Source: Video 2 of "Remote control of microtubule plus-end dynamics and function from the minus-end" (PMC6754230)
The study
The authors ask how yeast cells give different lengths and roles to the cytoplasmic (astral) microtubules growing from the two spindle pole bodies (SPBs, the yeast centrosomes, where microtubule minus-ends are anchored). They follow two motor proteins that affect microtubule dynamics, the kinesins Kip2 and Kip3, with live imaging, mutants and modelling.

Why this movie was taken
It shows Kip3, imaged under the same conditions as Kip2 for comparison. The cells are living Saccharomyces cerevisiae before anaphase; Kip3 is tagged at its own gene with three copies of superfolder GFP. Single greyscale panel; brighter means more GFP. Kip3 also labels the spindle microtubules inside the nucleus, not only cytoplasmic ones. No structure is labelled in the frames, and whether this strain also carries a GFP-tagged SPB marker is not clear. Spinning-disk stacks of 17 planes, 0.24 µm apart, one every 1.07 s, 80 time points (about 86 s), played about 3 times faster than real time. Scale bar 2 µm.

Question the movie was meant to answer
How is Kip3 signal distributed along a cytoplasmic microtubule over time, and can moving signal be followed on it?

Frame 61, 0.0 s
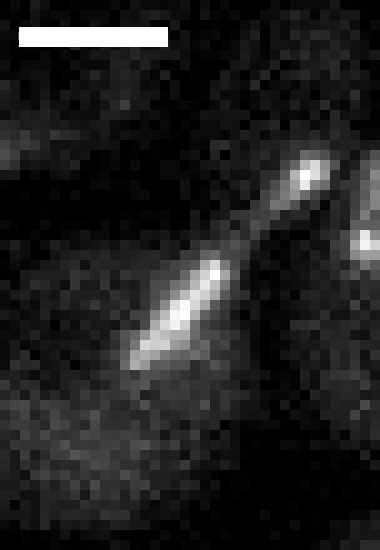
This cell is holding a short pre-anaphase spindle inside its nucleus, while one SPB sends a cytoplasmic microtubule outward, probably toward or into the bud, though the cell outline is not visible. The bright rod, about 1.6 µm long, fits such a spindle, where Kip3 sits on densely packed, overlapping microtubules. From one end of it, a fainter line of Kip3 runs roughly 1.8 µm, nearly in line with the spindle, to a bright spot. I read that spot as the microtubule plus-end and the junction with the rod as the SPB. The movie's title card names Spc72-yeGFP beside Kip3-3xsfGFP, so the SPBs carry a GFP marker too. Because both tags fluoresce alike, signal at the spindle ends is a mixture of SPB and Kip3.

Kip3 is a kinesin-8. In other work it walks toward plus-ends and promotes catastrophe and depolymerization there; because longer microtubules collect more motors along their length, they can deliver more to the tip, which helps limit length. The Kip3 here already fits that picture: it is sparse near the SPB, rises along the outer part of the shaft and peaks at the tip. Motors landing along the lattice and walking outward could produce this gradient, but a still image cannot show movement or tell whether the microtubule is growing or shrinking. The following frames test whether Kip3 can be tracked along the shaft and how its tip pool changes with microtubule length.

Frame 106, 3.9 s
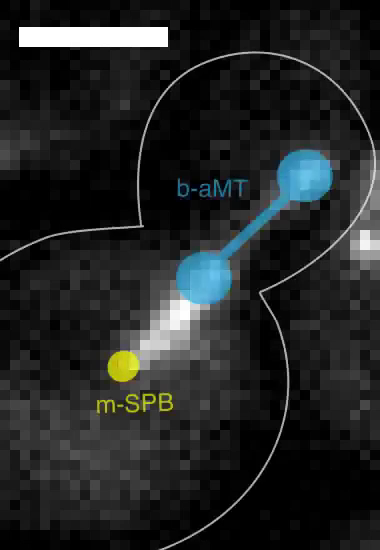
The cell shows no new behaviour here: the Kip3 signal is identical pixel for pixel, so the movie is holding its first image while annotations fade in, and the apparent stability says nothing about motor or microtubule dynamics.

The annotations do support the earlier reading. The spindle lies in the mother, aligned with the mother-bud axis, with its bud-facing SPB almost at the neck. From there the bud-directed astral microtubule (b-aMT) crosses into the bud, placing its Kip3-rich plus-end well inside. The SPB at the far end of the spindle is the mother-facing one (m-SPB), and no clear Kip3-decorated microtubule extends from it. It may have only a short or sparsely decorated one. This asymmetry suits a pre-anaphase cell: in other work, bud-directed microtubules help position the spindle by interacting with the bud cortex and with motors such as dynein. The separate bright spot beside the bud lies outside the outline, so it probably belongs to a neighbouring cell.

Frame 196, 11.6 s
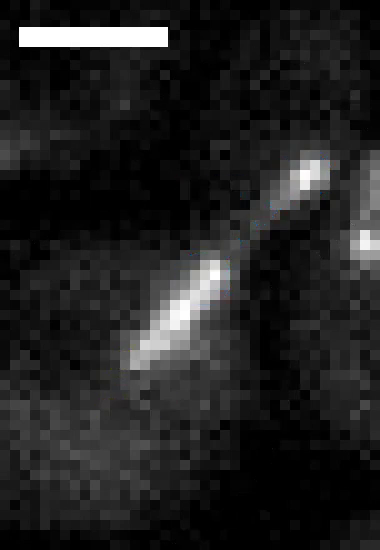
The cell still shows no dynamics: uncovering the microtubule reveals the same opening image, since even the background grain matches, so neither motor movement nor plus-end growth or shrinkage can be judged yet.

The uncovered view does sharpen the static picture. Kip3 is most abundant around mid-spindle, where antiparallel microtubules from the two SPBs probably overlap, and the signal has a second, smaller peak at the bud-facing end. That peak probably includes the SPB itself, because this strain also carries Spc72-yeGFP. Spc72 is the receptor that anchors cytoplasmic microtubules at the SPB, and in other work short spindles often carry more of it on the old SPB, the one normally inherited by the bud (PMC7470843). Kip3 at kinetochore-microtubule plus-ends close to the SPB, or at the base of the astral microtubule, may add to it. Just beyond it, the bud-directed microtubule carries very little Kip3 as it passes the neck. Signal then strengthens over roughly the outer third and peaks at the presumed plus-end. Walking and accumulation at the tip would give this profile, but so would direct binding near the end; only moving signal could separate them.

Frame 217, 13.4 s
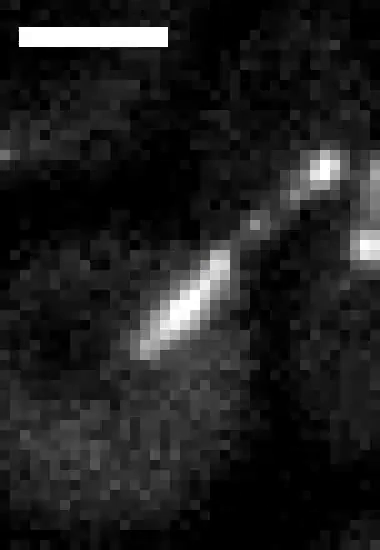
The cell is now seen changing, in two new images about a second apart, and Kip3 on its bud-directed microtubule redistributes while the microtubule keeps its length. Kip3 first spreads along the shaft as a faint, fairly continuous line. In the latest image it breaks into a discrete spot about 0.7 µm from the presumed SPB, near the neck, and a weaker patch about 0.5 µm behind the bright tip. The spot could be a few motors that have landed and are walking outward, but it appears in only one image, so neither movement nor direction is established. The low Kip3 near the neck that I described earlier is therefore not fixed.

The plus-end keeps its Kip3 pool and lies slightly farther into the bud. Because the spindle shifts by about the same 0.2 µm, this is not clear growth; the whole assembly moved, perhaps by cortical pulling or simply spindle jiggle.

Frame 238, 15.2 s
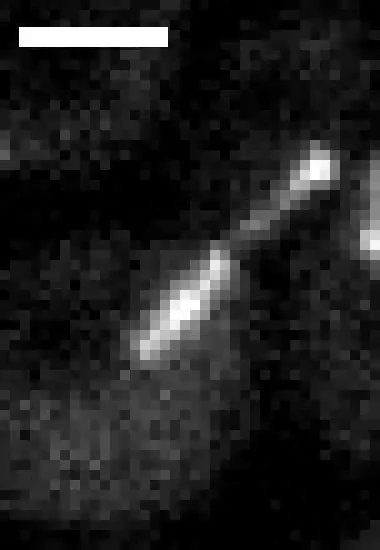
Kip3 on the bud-directed microtubule goes back to a nearly continuous gradient in what appears to be a single time step: the gap between the spot near the neck and the patch behind the tip fills in, and signal now rises steadily toward the plus-end.

Walking alone probably cannot explain this. Kip3 moves at roughly 50 nm/s in other work, so in about one second it would travel less than one image pixel (about 0.14 µm), whereas the filled gap spans several. New motors landing along the shaft are more likely, although with so few molecules, signal noise could also contribute. The earlier spot dims and blurs, with a weak maximum still close to its old position, so it gives no directed track.

The plus-end keeps its Kip3 pool and its distance from the presumed SPB, so neither growth nor shrinkage is evident. Repeated return to this tip-weighted profile fits landing plus outward walking, but does not exclude direct binding near the tip.

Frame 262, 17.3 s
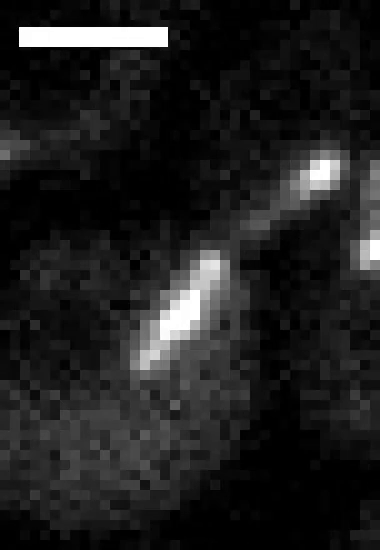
The cell keeps its Kip3 pool at the plus-end while the lower Kip3 signal along the bud-directed microtubule fluctuates. The stretch just behind the tip becomes less Kip3-rich, which would fit motors moving into the tip pool or unbinding, but the change is close to the noise. A weak spot is seen on and off about 0.7 to 0.8 µm from the presumed SPB. Over these three images a Kip3 walking at about 50 nm/s should have advanced some 0.15 µm, close to the limit of what can be resolved, so this spot is slow, nearly stationary or repeatedly refilled by landing motors, not yet a clear outward track.

The microtubule stays about 1.9 µm long and the spindle about 1.6 µm, within measurement error. Their angle opens by roughly 10°, perhaps as the microtubule pivots at the SPB or cortical forces nudge the assembly.

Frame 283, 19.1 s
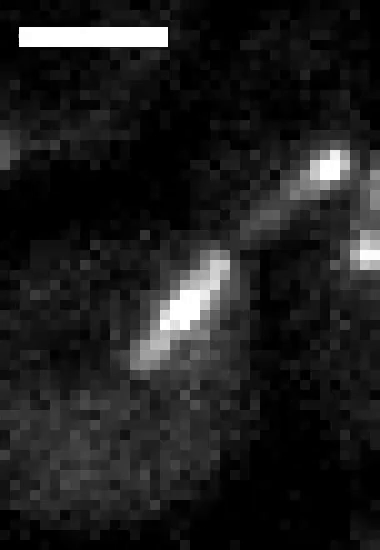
Kip3 on the bud-directed microtubule keeps its tip-weighted steady state: the plus-end pool persists while the sparse motors along the shaft keep rearranging. The weak patch above the neck looks like a possible outward track at first, moving from about 0.85 to 1.05 µm from the presumed SPB, but it then sits near 0.9 µm. A single walking cluster should not slip back, so this is more likely a changing group of motors that land, walk and detach, with signal noise contributing. Individual Kip3 motors may still be walking outward; they are just too dim and crowded to follow here.

The tip advances about 0.1 µm farther into the bud, but the bud-facing spindle end shifts almost as much, leaving the microtubule close to 1.9 to 2.0 µm. The tip pool is therefore present without clear shrinkage over these few seconds, so Kip3 accumulation does not immediately trigger catastrophe. Kip3 remains concentrated at mid-spindle; a brief brightening at the bud-facing end did not last.

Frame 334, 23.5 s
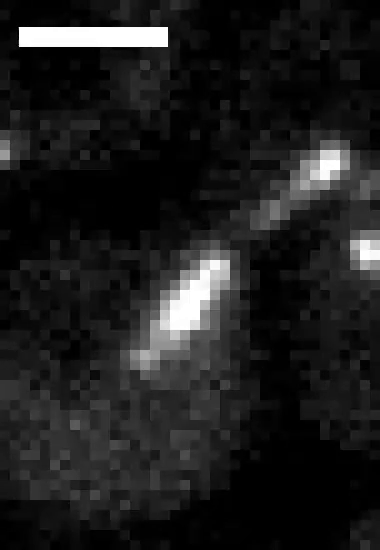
The bud-directed microtubule holds its length while Kip3 keeps turning over along it. Its plus-end pool persists throughout, slightly dimmer at the end of the interval, while the stretch just behind it becomes brighter. That shift could mean motors leaving the tip as others arrive, but it is little larger than the flicker. The microtubule stays near 1.9 to 2.0 µm, so there is still no catastrophe.

The weak patch on the shaft stays about 0.95 to 1.05 µm from the presumed SPB, at times a distinct spot and at times merged into the gradient. These four images span about 4 s, in which a motor walking at 50 nm/s would travel about 0.2 µm, and the patch shows no such advance. It is therefore unlikely to be one freely walking cluster; motors may pass through it and be replaced by new landings, or a few may pause there.

The spindle brightens over its bud-facing half without clear elongation, perhaps through more Kip3 on kinetochore or overlapping microtubules there.

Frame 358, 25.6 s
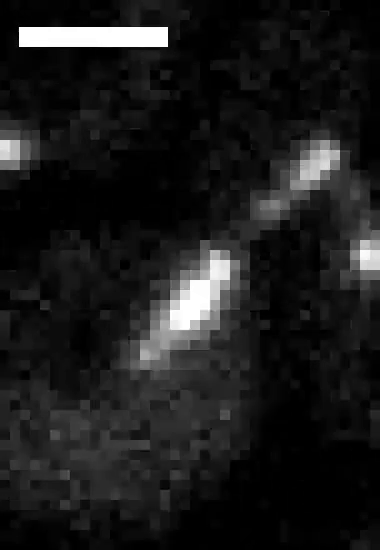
The bud-directed microtubule still holds its length, but its plus-end Kip3 pool becomes weaker and less sharply peaked. The tip starts as a compact bright spot and ends dimmer and stretched over about 0.5 µm of outer shaft, while its far edge stays about 2 µm from the presumed SPB. The whole field bleaches steadily, but only by a few percent over these three images, too little to explain the loss. Kip3 may be leaving the tip faster than walking motors replace it, though a small tilt or noise could contribute. There is no visible shortening, so this is not catastrophe.

The shaft patch again lies about 1.0 to 1.1 µm from the SPB, first merged with the outer gradient and then distinct, without an outward track. This fits motors landing and passing through, or a few pausing there. The spindle stays about 1.6 µm long.

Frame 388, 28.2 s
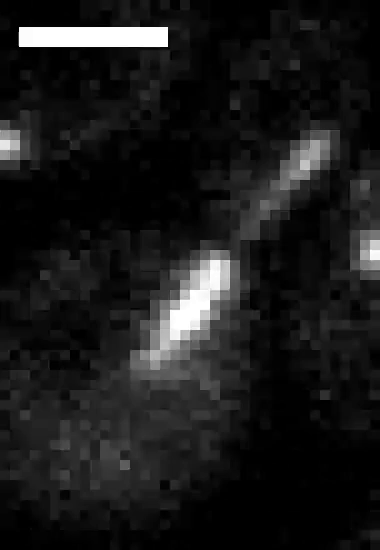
Kip3 on the bud-directed microtubule keeps exchanging around a tip-weighted profile. The plus-end pool first recovers to a compact bright spot, then dims and spreads again, while the tip stays about 2.1 µm from the presumed SPB, within a pixel of its earlier distance. The dimming I noted last time was therefore a passing fluctuation, not the start of lasting Kip3 loss, and neither low nor high tip signal is followed by visible shortening.

The shaft patch about 1 µm from the SPB dissolves into a weak, continuous line reaching to about 0.5 µm from it. Kip3 walks toward plus-ends in other work, so this SPB-ward filling is unlikely to be motors moving along the shaft. New landings nearer the SPB are more likely, though noise or a small tilt could contribute. There is still no outward track.

The microtubule pivots slightly against the spindle, whose length holds. Kip3 brightens near its bud-facing end, but similar brightening has been transient before.

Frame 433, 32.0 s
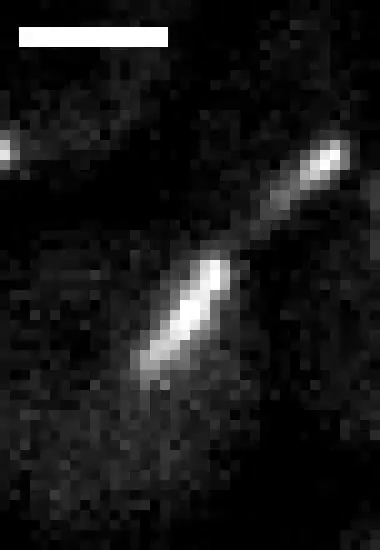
The bud-directed microtubule swings about its SPB while its plus-end Kip3 pool runs down and is then restored. It first pivots about 8° in one direction, and its tip is then weakest and appears drawn back by about 0.3 µm. The tip recovers partly, then brightens by about 40% in the last one-image step as the microtubule swings back about 10° the other way and reaches about 2.1 to 2.2 µm again. Regaining some 0.3 µm in about a second is far too fast for microtubule growth, so the brief retreat was most likely foreshortening as the microtubule tilted, and part of the tip's dimming and recovery probably comes from the same movement. Direct binding at the tip could add to it, but Kip3 walking at about 50 nm/s could not deliver that much so quickly. The swing may reflect cortical pulling in the bud.

A shaft patch shifts from about 1.1 to 1.3 µm from the SPB over four images, some 60 to 80 nm/s and thus close to walking speed. It is the best candidate yet for outward-moving Kip3, although the pivoting also changes apparent positions.

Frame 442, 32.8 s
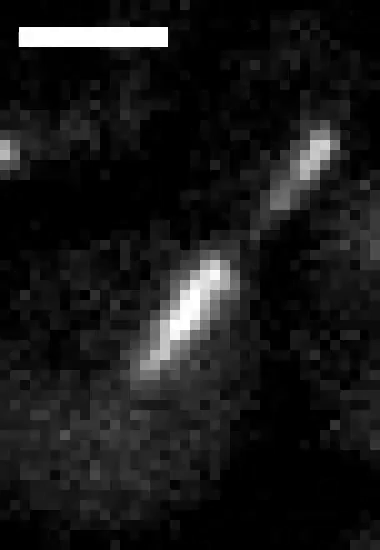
The bud-directed microtubule swings back toward the spindle axis, reversing part of its previous pivot, and its plus-end Kip3 pool dims at the same time. In the single new image here the angle between microtubule and spindle narrows from roughly 10° to 5°, with the tip moving about 0.2 µm. Such a quick reversal fits free pivoting at the SPB or a brief, easily lost cortical contact better than sustained pulling.

The tip's Kip3 goes from a compact peak to a weaker stretch of about 0.5 µm. The spindle and the mother cytoplasm keep nearly the same brightness, so this is not a dip shared by the whole image. Motors leaving the tip, or the microtubule tilting as it pivots, are more likely.

The microtubule still measures about 2.1 to 2.2 µm with the dimmer tip, so its full length is real and not an effect of tip brightness. The shaft patch stays near 1.3 µm from the SPB. At 50 nm/s, one step would be too small to resolve, so outward walking is neither confirmed nor excluded.

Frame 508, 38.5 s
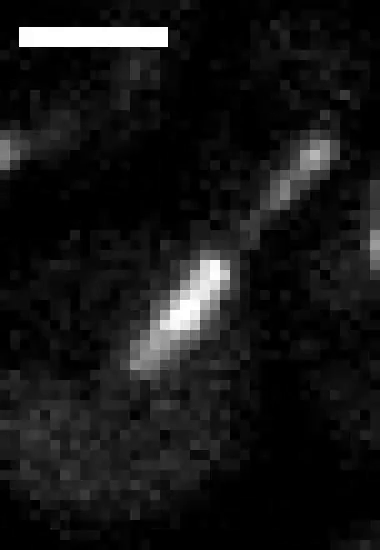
The bud-directed microtubule gains and then loses plus-end Kip3 while its length barely changes. The tip pool is compact and bright in the first two images, then runs down over roughly 3 to 4 s to a dim peak less than twice as strong as the shaft behind it. This loss is much larger than the slow bleaching of the field, so motor exchange or small local tilts probably cause it.

The plus-end remains about 2.1 to 2.2 µm from the presumed SPB, so a depleted tip is still not followed by shortening.

Along the shaft, Kip3 briefly forms a line reaching almost back to the SPB, then breaks up again, suggesting fresh landings. The patch near 1.3 µm shifts to about 1.4 µm, then stays there. That net advance is compatible with slow walking, but the patch blurs into the gradient on the way, so identity is lost. The microtubule stays nearly aligned with the spindle, whose length holds.

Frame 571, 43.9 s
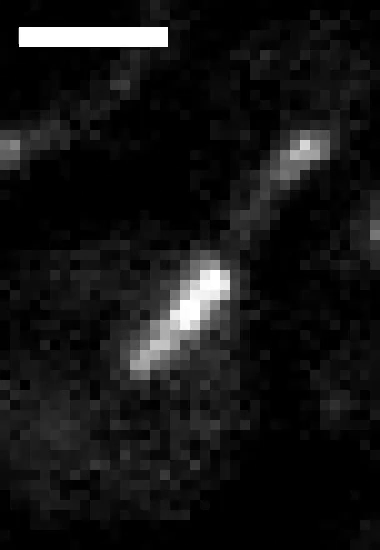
Kip3 on the bud-directed microtubule gives its best hint so far of outward transport feeding the plus-end. The shaft patch sits about 1.4 to 1.5 µm from the presumed SPB for four images. It then shifts outward by about 0.2 µm and merges into the tip signal, as its gap to the tip closes from roughly 0.6 to 0.3 µm. That is faster than 50 nm/s, but the shift is only slightly larger than can be resolved, so a changing group of motors remains possible.

The tip pool peaks early, runs down for about three images, then sharpens again as the patch merges. The spindle signal stays steady during that recovery, so shared imaging fluctuation is unlikely; motor arrival, or a small tilt, fits better.

The microtubule stays near 2.1 µm, still without shortening, but ends bent at the SPB and gently curved, perhaps from cortical contact. Weak Kip3 near the SPB comes and goes without an outward track.

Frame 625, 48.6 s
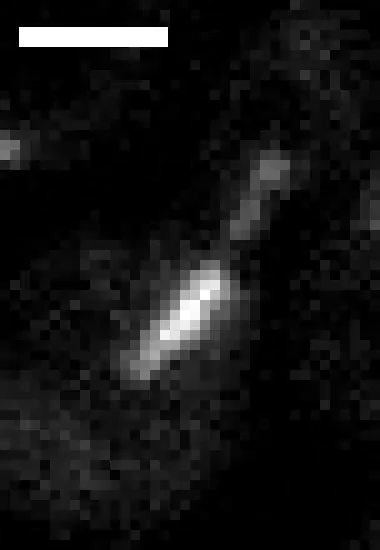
The bud-directed microtubule now appears to shorten, perhaps after a catastrophe. Its plus-end starts about 2.1 µm from the presumed SPB and steps back through about 1.9 and 1.8 to 1.65 µm, while the spindle keeps its length and place. The retreat runs through several images without rebound, unlike the brief dip at about 29 to 31 s. However, the microtubule also swings about 10° in the same direction as it did then, and the retreat, near 0.1 µm/s, is about ten times the mean shrinkage rate reported for bud-directed microtubules (0.57 µm/min, PMC2958848). Tilting out of the imaging plane therefore probably exaggerates it.

The retreat follows the merging of the shaft patch with the tip, when Kip3 covers a broad outer stretch. That order suits Kip3 promoting catastrophe in other work, but similar peaks earlier had no such effect, so one event shows no cause. The tip pool loses about 40% of its signal instead of concentrating, far more than bleaching over these few images, perhaps as motors leave with the lost tubulin.

A separate patch brightens about 0.9 µm from the SPB without clearly moving. It nears the tip mainly because the tip retreats.

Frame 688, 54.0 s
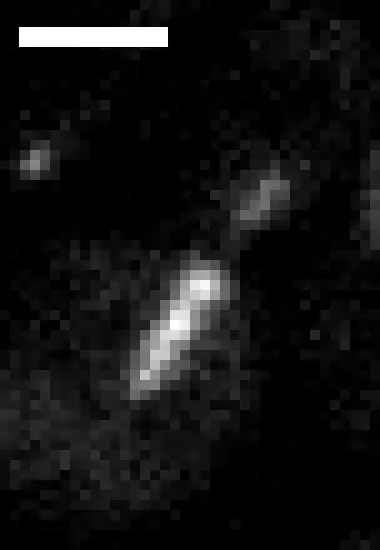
The bud-directed microtubule stops its clear retreat and stays short, at about 1.5 to 1.75 µm from presumed SPB to plus-end, without regrowing to its earlier 2.1 µm. Over this interval it swings back by more than 10° toward its former direction, yet the lost length does not return as it did after the earlier swing at about 29 to 32 s. That favours genuine net shortening, with tilt perhaps adding to the speed of the retreat. Whether the tip has paused, been rescued or is still shrinking slowly cannot be told: at the mean rate reported in other work (0.57 µm/min, PMC2958848) it would lose less than 0.1 µm in this time.

The tip does not rebuild its compact Kip3 pool. Weak tip signal and the shaft patch, still about 1 µm from the SPB, flicker separately and then join into one dim stretch. A shorter shaft offers motors fewer landing sites, which would fit this, but dim tips also occurred at full length.

The bud-facing spindle end becomes about as bright as mid-spindle over several images. Part of this is the SPB's own Spc72-yeGFP, so extra Kip3 on kinetochore microtubules or at the astral microtubule's base is only a possibility. Finally, spindle and microtubule pivot in opposite directions, reversing the bend at the SPB, as a flexible attachment would allow.

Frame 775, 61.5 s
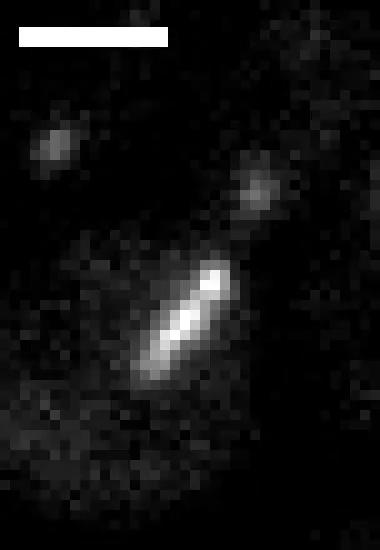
The bud-directed microtubule appears to shorten a little further and then hold, while its remaining Kip3 gathers at what is probably the plus-end. The dim outer stretch condenses into one compact spot that moves from about 1.4 to 1.25 µm from the presumed SPB within about three images. The spot stays near there for about five more, so the microtubule has lost over a third of its earlier 2.1 µm in steps with pauses, and no regrowth follows.

A shrinking tip meeting the slower shaft patch could produce the merger, but outer motors detaching would look similar. The spot later dims and broadens, while the shaft carries only a faint, intermittent line, with no outward track.

The spindle's bud-facing end stands out as a separate spot despite one brief dip, as expected if Spc72-yeGFP marks the SPB there, with Kip3 possibly adding to it. A short side projection there appears twice, perhaps a second astral microtubule, though too intermittent to be sure. The spindle tilts slightly without elongating.

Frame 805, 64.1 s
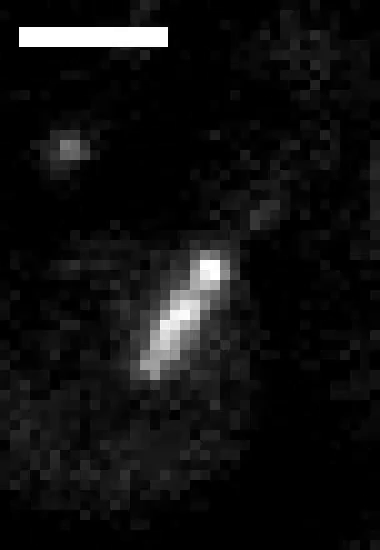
The bud-directed microtubule loses its compact Kip3 pool in three new images, so its plus-end becomes hard to place. The spot about 1.35 µm from the presumed SPB first dims. A faint, nearly continuous Kip3 line then reaches back to the SPB, and finally only a weak patch remains, about 1.0 µm out. The line shows that shaft still extended to about 1.4 µm after the pool faded, so Kip3 was lost before any shortening could be seen. The last image could mean renewed shrinkage, or an outer shaft with too few motors to see.

Motors detaching faster than a short shaft resupplies them would fit. The field has been bleaching slowly all along, which makes remaining motors harder to see, but only by a few percent over these images. The microtubule also swings roughly 15° across the spindle axis as the pool first dims, so tilt may contribute. The SPB-ward line probably reflects fresh landings, not plus-end-directed walking.

The spindle keeps its length, and its bud-facing end stays strong, probably with a share from Spc72-yeGFP at the SPB.

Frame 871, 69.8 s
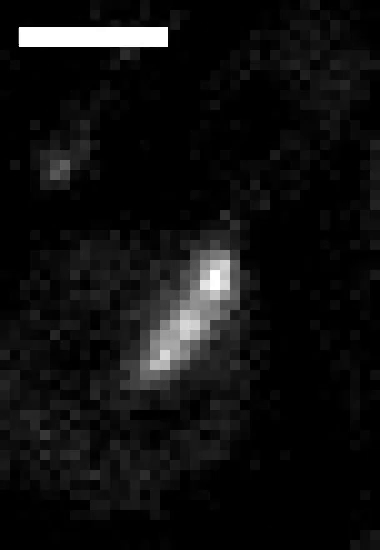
The bud-directed microtubule persists at its shortened length but carries too little Kip3 to rebuild a tip pool. A weak patch or line appears at about 1.0 to 1.1 µm from the presumed SPB, with signal twice reaching 1.35 to 1.4 µm, and becomes barely traceable at the end. The 1.0 µm patch in my last note was therefore probably not renewed shrinkage, but a longer shaft with little Kip3 on its outer part. The patch varies without an outward track, so sparse motors landing and leaving remain the simplest reading. A short shaft supplying few motors would fit, but tilt could also hide the plus-end, and by now bleaching has removed well over half of the cytoplasmic signal, so a few motors could escape notice.

In the neighbouring cell, a bright spot moves about 0.3 µm with a faint line trailing behind it. It may be a Kip3-rich plus-end that is moving or pivoting, or an SPB marked by Spc72 with a microtubule attached.

The spindle hardly moves and does not elongate, and its bud-facing end is now its brightest part, where SPB marker and Kip3 cannot be separated.

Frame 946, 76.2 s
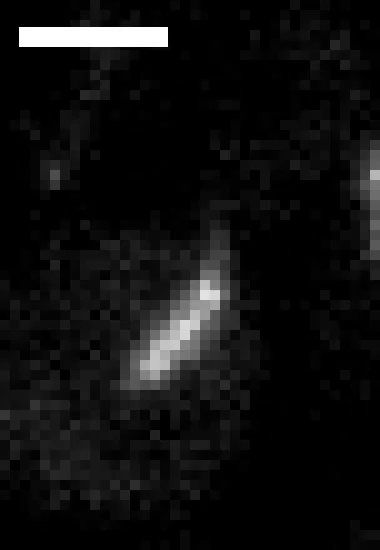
The SPB facing the bud now carries a short, Kip3-decorated cytoplasmic microtubule that persists over at least four images, instead of the sparse line that was barely traceable before. Signal reaches about 0.8 µm beyond the spindle end, without a compact tip pool, and leans roughly 30° to 40° away from the spindle axis. It may be the shortened bud-directed microtubule, pivoted into a new orientation and reloaded with motors. It could also be a second astral microtubule, so further shrinkage is not proven. The signal appears within about two images, too fast for walking at 50 nm/s. Direct landing or pivoting into view fits better.

The bud-facing spindle end dims slightly while the spindle's profile becomes more even. As this end also holds Spc72-yeGFP, the dimming need not be Kip3 leaving. That end moves about 0.15 to 0.2 µm toward the mother, perhaps partly uncovering the astral microtubule's base, with no spindle elongation.

In the neighbouring cell, a faint line now runs well away from the dimming spot, so the spot sits at one end of a microtubule, either a plus-end or a marked SPB.

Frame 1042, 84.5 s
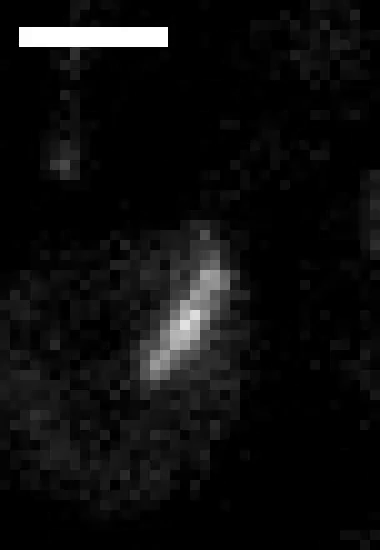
The cell keeps its short Kip3-decorated astral microtubule, while the spindle turns to line up better with it. Weak signal extends about 0.6 to 0.85 µm beyond the bud-facing spindle end in nearly every image. This persistence, with no line reappearing deeper in the bud, favours the shortened bud-directed microtubule over a passing second one, although a motor-poor outer shaft could still be missed. No compact tip pool or outward track appears, as expected if a short shaft collects few motors, but the bleached, low signal could hide both.

The spindle rotates roughly 8 to 10° toward the microtubule early on, then holds that angle at about 1.5 to 1.6 µm long. Force through the microtubule may turn it, or the spindle may simply be jiggling. In the last image the microtubule swings away again, so any pull is not sustained.

The strongest signal returns to mid-spindle as the bud-facing end fades relative to it. The Spc72-yeGFP at that SPB should change little in so short a time, so the shift suggests that Kip3 had added to the end signal and then redistributed among spindle microtubules, though tilt of the spindle could contribute.

